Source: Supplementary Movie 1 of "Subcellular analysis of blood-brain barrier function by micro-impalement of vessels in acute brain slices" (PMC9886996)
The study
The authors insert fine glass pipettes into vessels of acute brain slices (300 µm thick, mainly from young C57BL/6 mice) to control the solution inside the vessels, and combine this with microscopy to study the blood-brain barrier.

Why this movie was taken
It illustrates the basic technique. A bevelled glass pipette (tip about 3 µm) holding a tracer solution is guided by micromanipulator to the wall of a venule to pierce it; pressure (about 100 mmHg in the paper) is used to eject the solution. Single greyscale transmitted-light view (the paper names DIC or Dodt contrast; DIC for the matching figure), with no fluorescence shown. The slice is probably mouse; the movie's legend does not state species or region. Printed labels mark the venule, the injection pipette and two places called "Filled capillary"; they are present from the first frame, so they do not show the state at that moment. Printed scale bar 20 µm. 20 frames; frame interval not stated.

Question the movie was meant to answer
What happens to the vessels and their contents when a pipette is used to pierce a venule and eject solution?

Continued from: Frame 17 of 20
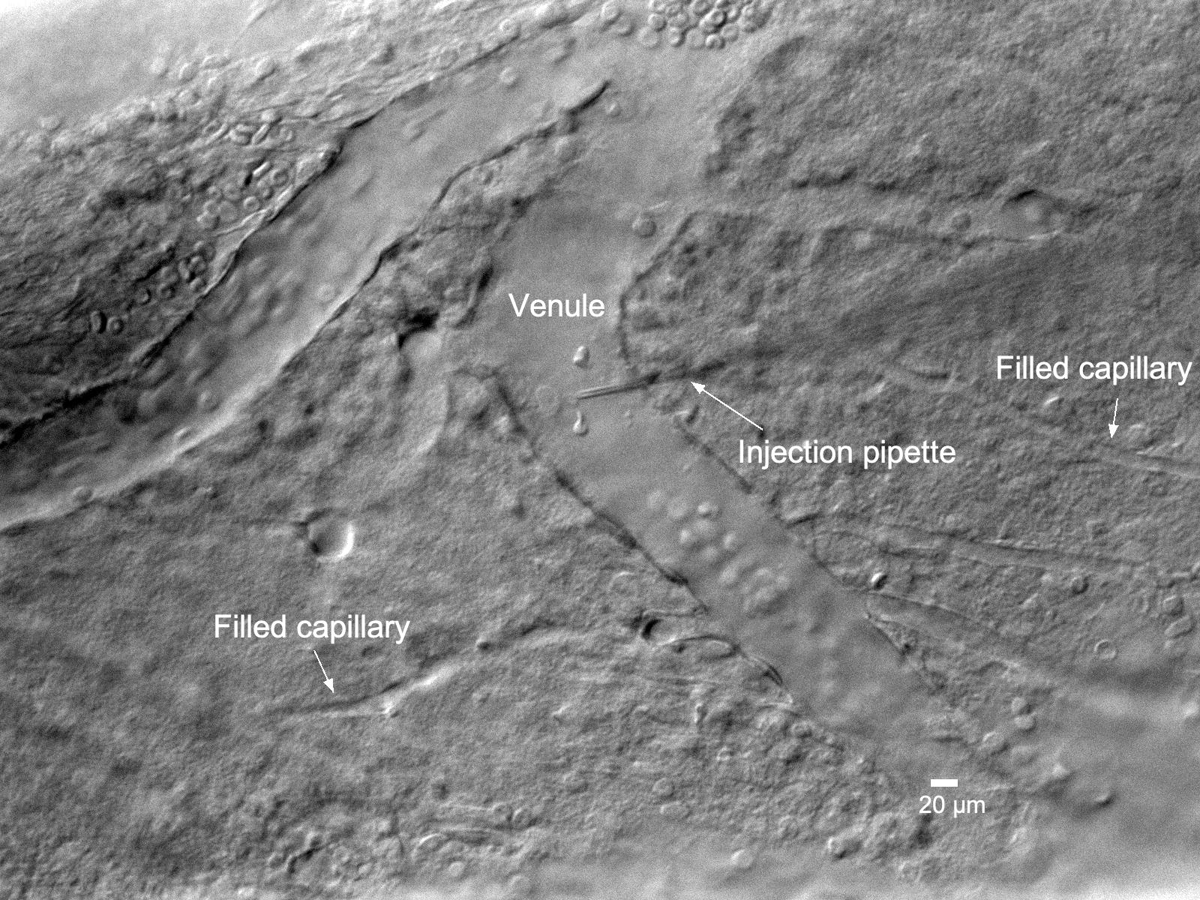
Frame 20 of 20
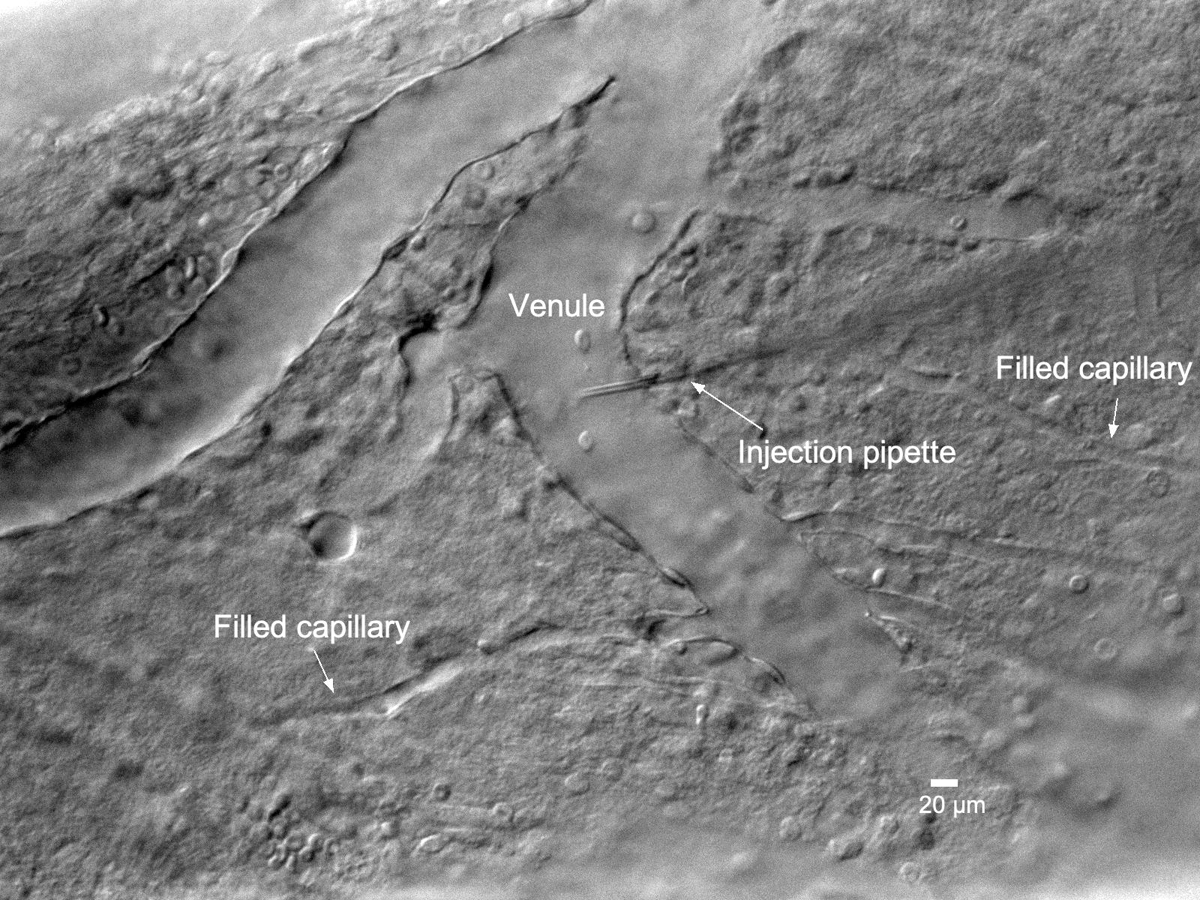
The injected solution has now replaced nearly all visible blood in the larger vessel. Its remaining discs are still partly streaked, then disappear within one frame step before the largest focus change, so this is washout. The compact cluster at the opposite end also withdraws in steps until it leaves view, so displacement runs both ways from the junction. In the narrow branch of the larger vessel, the file of red cells retreats farther from the mouth by frame 19. A few blurred bodies remain in the main lumen, perhaps settled or adherent cells.

The emptied vessel stays open, with continuous walls and no obvious tissue swelling. Cells outside are not swept away, so gross rupture is unlikely, but this contrast cannot test molecular barrier tightness.

Far-venule cells rearrange slightly before blurring with the final refocus, which does not show they were flushed. By frame 19 the tailed body beside the tip has lost its long tail and lies about one cell width farther away, as if its tether had broken or slackened; the other holds its place until frame 20, then sits slightly farther out and looks rounder. Parts of one labelled capillary sharpen while the other fades in places, but tissue focus changes at the same step, so this neither adds to nor weakens the earlier evidence for filling.

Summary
In a brain slice without a heartbeat, blood stays trapped in vessels until a pressure difference moves it. Through frame 3, red cells packed the larger vessel and junction, with looser cells in the venule. The frame interval is unstated, so times are frame numbers. The pipette met and probably indented the venule wall by frame 4; by frame 6 its tip appeared to lie inside the lumen, although rupture was not caught. Red cells between tip and junction held their places through frame 8, then were swept away by frame 9. Surges separated by lulls diluted the pack (frames 9–11), then thinned it (12–18). By frame 20 the larger vessel was almost clear, with blood displaced both ways from the junction. Small branches responded too: the capillary nearer the far venule gained a firm outline in sequence from the venule to its label (frames 9–12), and a file of red cells retreated up a narrow branch of the larger vessel (12–19). Far-venule cells moved two to three cell widths away from the tip by frame 12, then almost stopped, so most fluid probably took the lower-resistance junction route. The walls remained continuous, without obvious gross leak.

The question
The movie answers this largely. It clearly shows that ejection after impalement pushes trapped blood out of the connected larger vessel: compare frame 1 with frames 9, 14 and 20. The blood was mobile, and the emptied lumen stayed open. Piercing is well supported by the tip's position from frame 6 and the flush at frame 9, but the moment of rupture and the seal around the glass are not shown. Capillary filling is likely for the capillary nearer the far venule: its opening advanced stepwise, and the last step, at frame 12, came while the surrounding tissue held focus. For the other labelled capillary, the change at frames 9–11 coincided with refocusing and stays uncertain. Without visible tracer, the movie cannot measure filling or test whether the molecular barrier survived. Sizes are given in cell widths because the printed bar makes red cells about 13 µm across, whereas house-mouse red cells are about 5.5 µm (PMC10891711); if the slice is mouse, the bar may be wrong.

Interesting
First, a round profile beside the venule appears, in frame 4's focal plane, to be the end of a curved side branch. It held a body through frame 8, lost it at frame 9 as flushing began, and then looked clear and slightly wider. A trapped cell leaving a distending vessel is the likeliest reading, but focus shifted slightly; z-stacks with fluorescent tracer and an endothelial label would test this against a vacuole or swelling cell.

Second, two profiles by the tip stay while neighbours are flushed. One carries a tail from frame 9 until it loses it and moves away by frame 19. Tethering is likely, although trapping in recirculating fluid beside the jet is possible, and their identity is uncertain. Red-cell, platelet and leukocyte labels, with stepped pressure, would test adhesion and elastic recovery.

Third, far-venule cells shift and then stop by frame 12, just as the nearby capillary finishes opening, while the larger vessel goes on emptying. The distal branches may have filled elastically against a high outflow resistance; obstruction or pericyte constriction is speculative. Tracking beads, imaging pericytes and applying a vasodilator could separate these explanations.

